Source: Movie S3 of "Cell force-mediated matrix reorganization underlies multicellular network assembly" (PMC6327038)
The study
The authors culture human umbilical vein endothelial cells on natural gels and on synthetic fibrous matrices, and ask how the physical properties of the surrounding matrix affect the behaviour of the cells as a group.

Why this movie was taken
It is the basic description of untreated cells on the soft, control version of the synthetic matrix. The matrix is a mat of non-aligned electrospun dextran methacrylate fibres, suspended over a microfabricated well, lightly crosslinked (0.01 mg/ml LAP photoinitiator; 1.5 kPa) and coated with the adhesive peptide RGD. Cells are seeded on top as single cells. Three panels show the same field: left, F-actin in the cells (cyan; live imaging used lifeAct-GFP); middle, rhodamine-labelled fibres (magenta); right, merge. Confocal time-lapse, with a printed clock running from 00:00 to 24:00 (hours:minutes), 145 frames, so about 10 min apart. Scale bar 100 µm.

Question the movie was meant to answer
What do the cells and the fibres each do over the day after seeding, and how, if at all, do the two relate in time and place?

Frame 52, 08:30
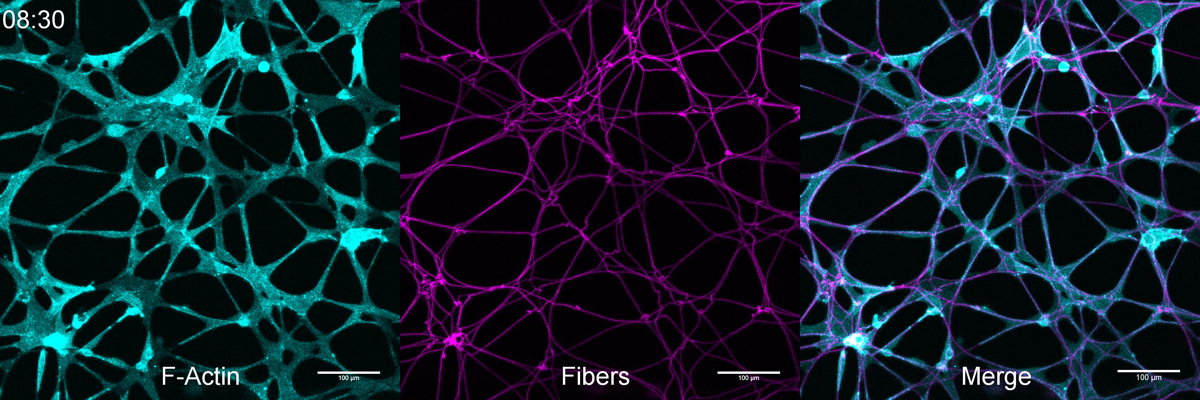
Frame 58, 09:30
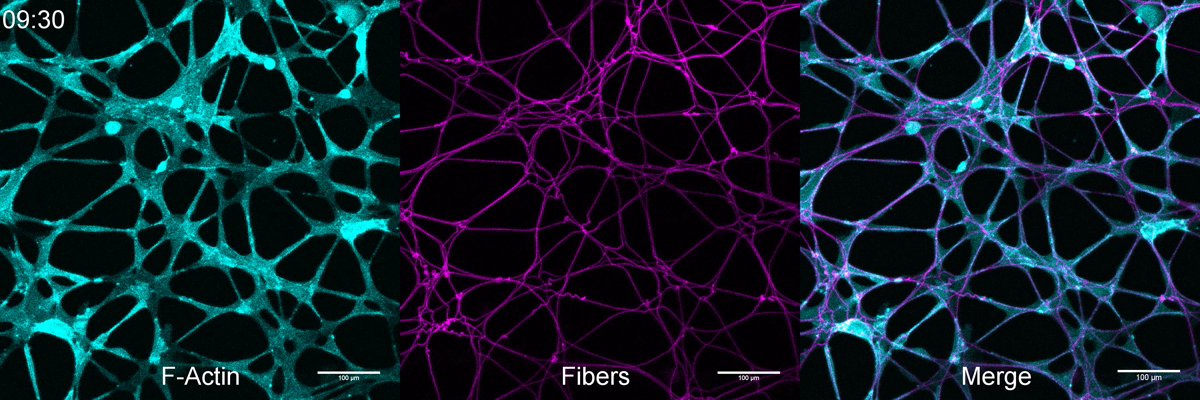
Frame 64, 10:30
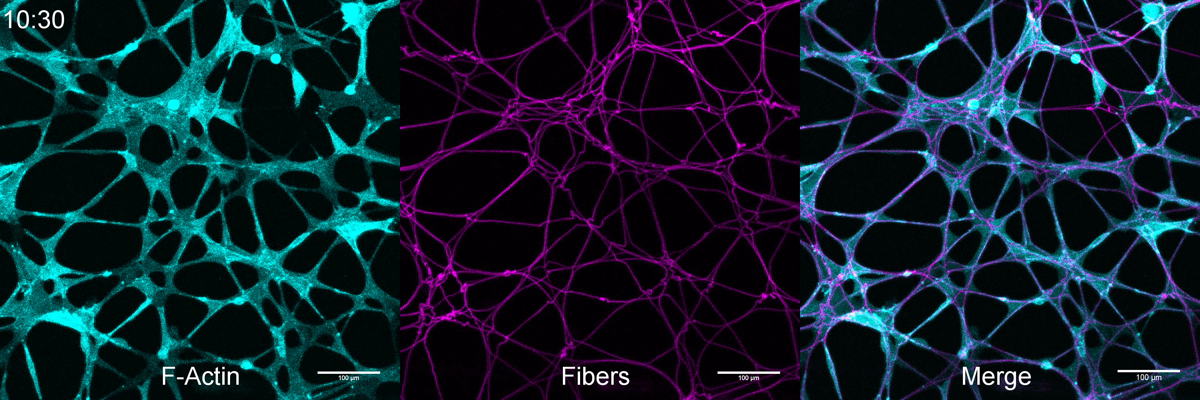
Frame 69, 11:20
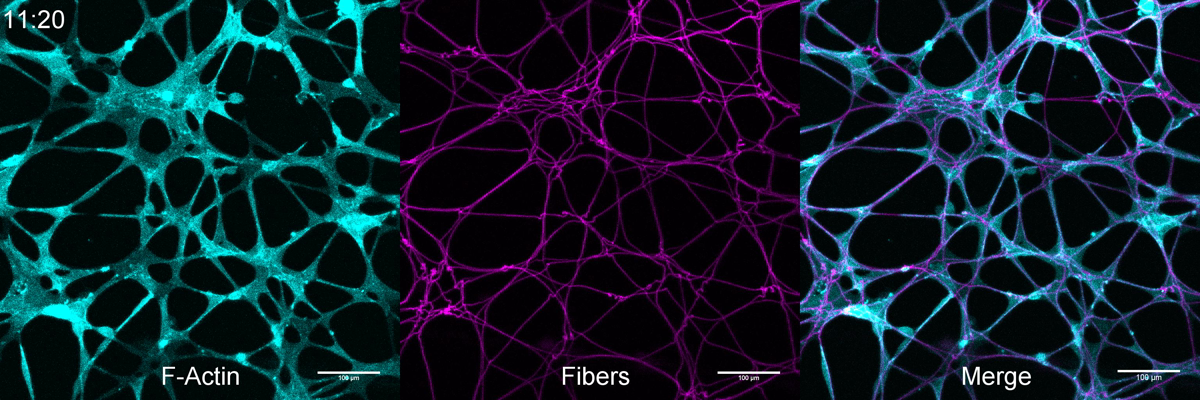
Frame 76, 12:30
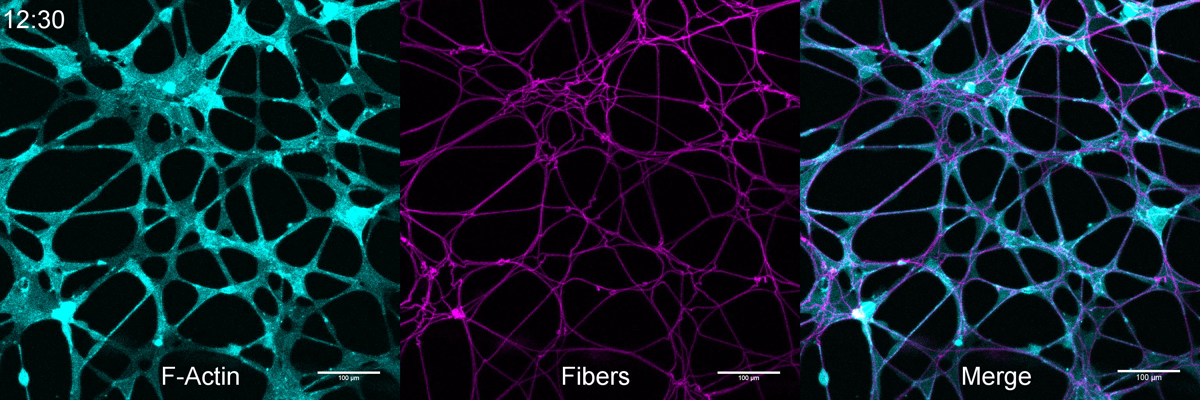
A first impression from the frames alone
The network rebuilds nearly the same cross-shaped mesh after losing it for over an hour. Seen: by 08:10-09:30 a horizontal and a vertical actin strand cross in this gap. One rim cell withdraws and rounds (10:20-11:00), and several openings merge into one very large gap (10:50-11:30). By 12:20 a horizontal and a vertical strand again cross in nearly the same layout. The notes describe regrowth along fibres, but not that the earlier topology is restored. Inference: the suspended fibres store the layout, so a transient loss of cells, probably a division, does not erase it. This acts like a natural ablation and suggests matrix memory of network architecture, not only guidance of single cells.

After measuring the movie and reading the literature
Cells return to fibres bared during apparent division
In one event, a vessel-lining cell rounded up and apparently divided, baring synthetic fibres that stayed in view, and cells spread back over the same main fibre within about 100 minutes, as expected where fibres are almost the only surface to grow on.

What would prove the reader's claim was not available: no fibre was cut, no nucleus labelled, and there is no second soft-matrix field. What follows is one event.

The loss and return are real in the pixels. In the upper-right gap a horizontal and a vertical actin strand cross at frames 54-62, each on a fibre. At 10:20 a cell on the right rim lets go. Actin on the middle of the horizontal fibre falls from 60-92 to 11-14, near background, for nine frames, and is back by 12:00. The openings beside it merge from 1,787 and 1,665 px into 7,491 px and return at 1,777 and 1,674 px. But the vertical strand was only interrupted near the crossing for about 40 minutes, at least 63% of the gap's covered fibre stayed covered, and the openings go from 8 to 4 to 10. The main cross came back; the fine mesh did not come back the same.

The cell shapes suggest why. The rim cell rounds, is two-lobed at frame 67 and respreads from 68; a left-hand cell is round at frames 67-70, matching the break in the vertical strand. Division is inferred.

The horizontal fibre stays visible throughout and processes advance over it from both ends. So persisting fibres keep the layout, as the reader inferred, though they are not fixed: they were dragged about 21 µm in the gap. Memory beyond guidance is not supported. Thin actin lies on fibres 95-97% of the time against 40-46% for shifted maps, and almost all fibre is covered, so a bared fibre has nearly no other fate than being filled. Previously covered points returned in 115 of 117 episodes, and points not seen covered were filled in 52 of 52, with similar waits. The comparison is at ceiling and its points are clustered, so a subtle memory is neither shown nor excluded.

Other movies do not help: S4 is the same recording, and in the stiff matrix all fibres fill progressively.

The source paper has the stronger experiment: fibres hold their shape after lysis, and reseeded cells take a network-like form by contact guidance. Re-occupation of the mother's footprint after mitosis is known. What is new is a single live example. A brief splitting of the bared bundle at frames 65-70 hints at reversible bundling, but it starts late, flickers before the loss and was seen once.

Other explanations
1. Matrix stores architecture, in the weak sense that the fibre layout outlasts cells: a description of the same thing, already shown by the authors by lysis and reseeding. About 85%.
2. Specific memory of former occupancy (deposited fibronectin, retraction fibres): untested; no difference seen, at ceiling. Actin on the middle of the bare fibre is 11-14 against background 9, so bright retraction fibres are not seen, faint ones not excluded. About 10%.
3. Non-mitotic rounding: against it, the dumbbell at frame 67 and respreading; no nuclear label. About 20%.
4. Focus or display artefact: fibres in place stay bright and nearby actin is unchanged. Under 2%.
5. New strands on different fibres: against it for the main horizontal fibre, its continuous trace. Partly so at the lower right, where diagonals were dragged and re-bundled.

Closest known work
Nearest, PMC6327038 (source, opened in part): reorganised fibres persist without cells and reseeded cells make a network along them. Same principle, stronger test. What is left as new is only one live, spontaneous loss and return on the same traced fibre.
PMC7614879 (opened at passages): states that daughters respread along retraction fibres to re-occupy the mother's footprint, citing earlier work; own cells are MCF10A in culture, not a suspended endothelial network.
PMC6863948 (opened at passages): reports that an earlier tumour study found reuse of empty basement membrane sleeves, whereas in cornea after long regression they were not reused. Same scaffold idea; different scale and time.
PMC7619237 (opened at passages): endothelial division with and without rounding; does not test return to fibres.
PMC4610218 (search listing only): endothelial division in zebrafish sprouts.

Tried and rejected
- First vertical-fibre route followed the rim; replaced by a constrained path. Single-frame path jumps ignored (diagonal, frame 65); in a check the traced diagonal and vertical paths also leave the fibre briefly in some frames (fibre minimum 5-20), so only the horizontal trace is fully continuous.
- First field-wide skeleton dropped diagonal pieces (inferred from 570 points and 16% co-location); checks discarded for a check.
- Memory of occupancy: no difference, at ceiling.
- Static fibre layout: rejected; between frames 62 and 73 median displacement after removing drift is 13 px (about 21 µm) in the gap versus 6 px field-wide, tracking error included.
- S4 as a repeat: rejected, same recording.
- S5 comparison: does not separate previously covered (97.4%) from not-seen-covered points (99.2%) either.

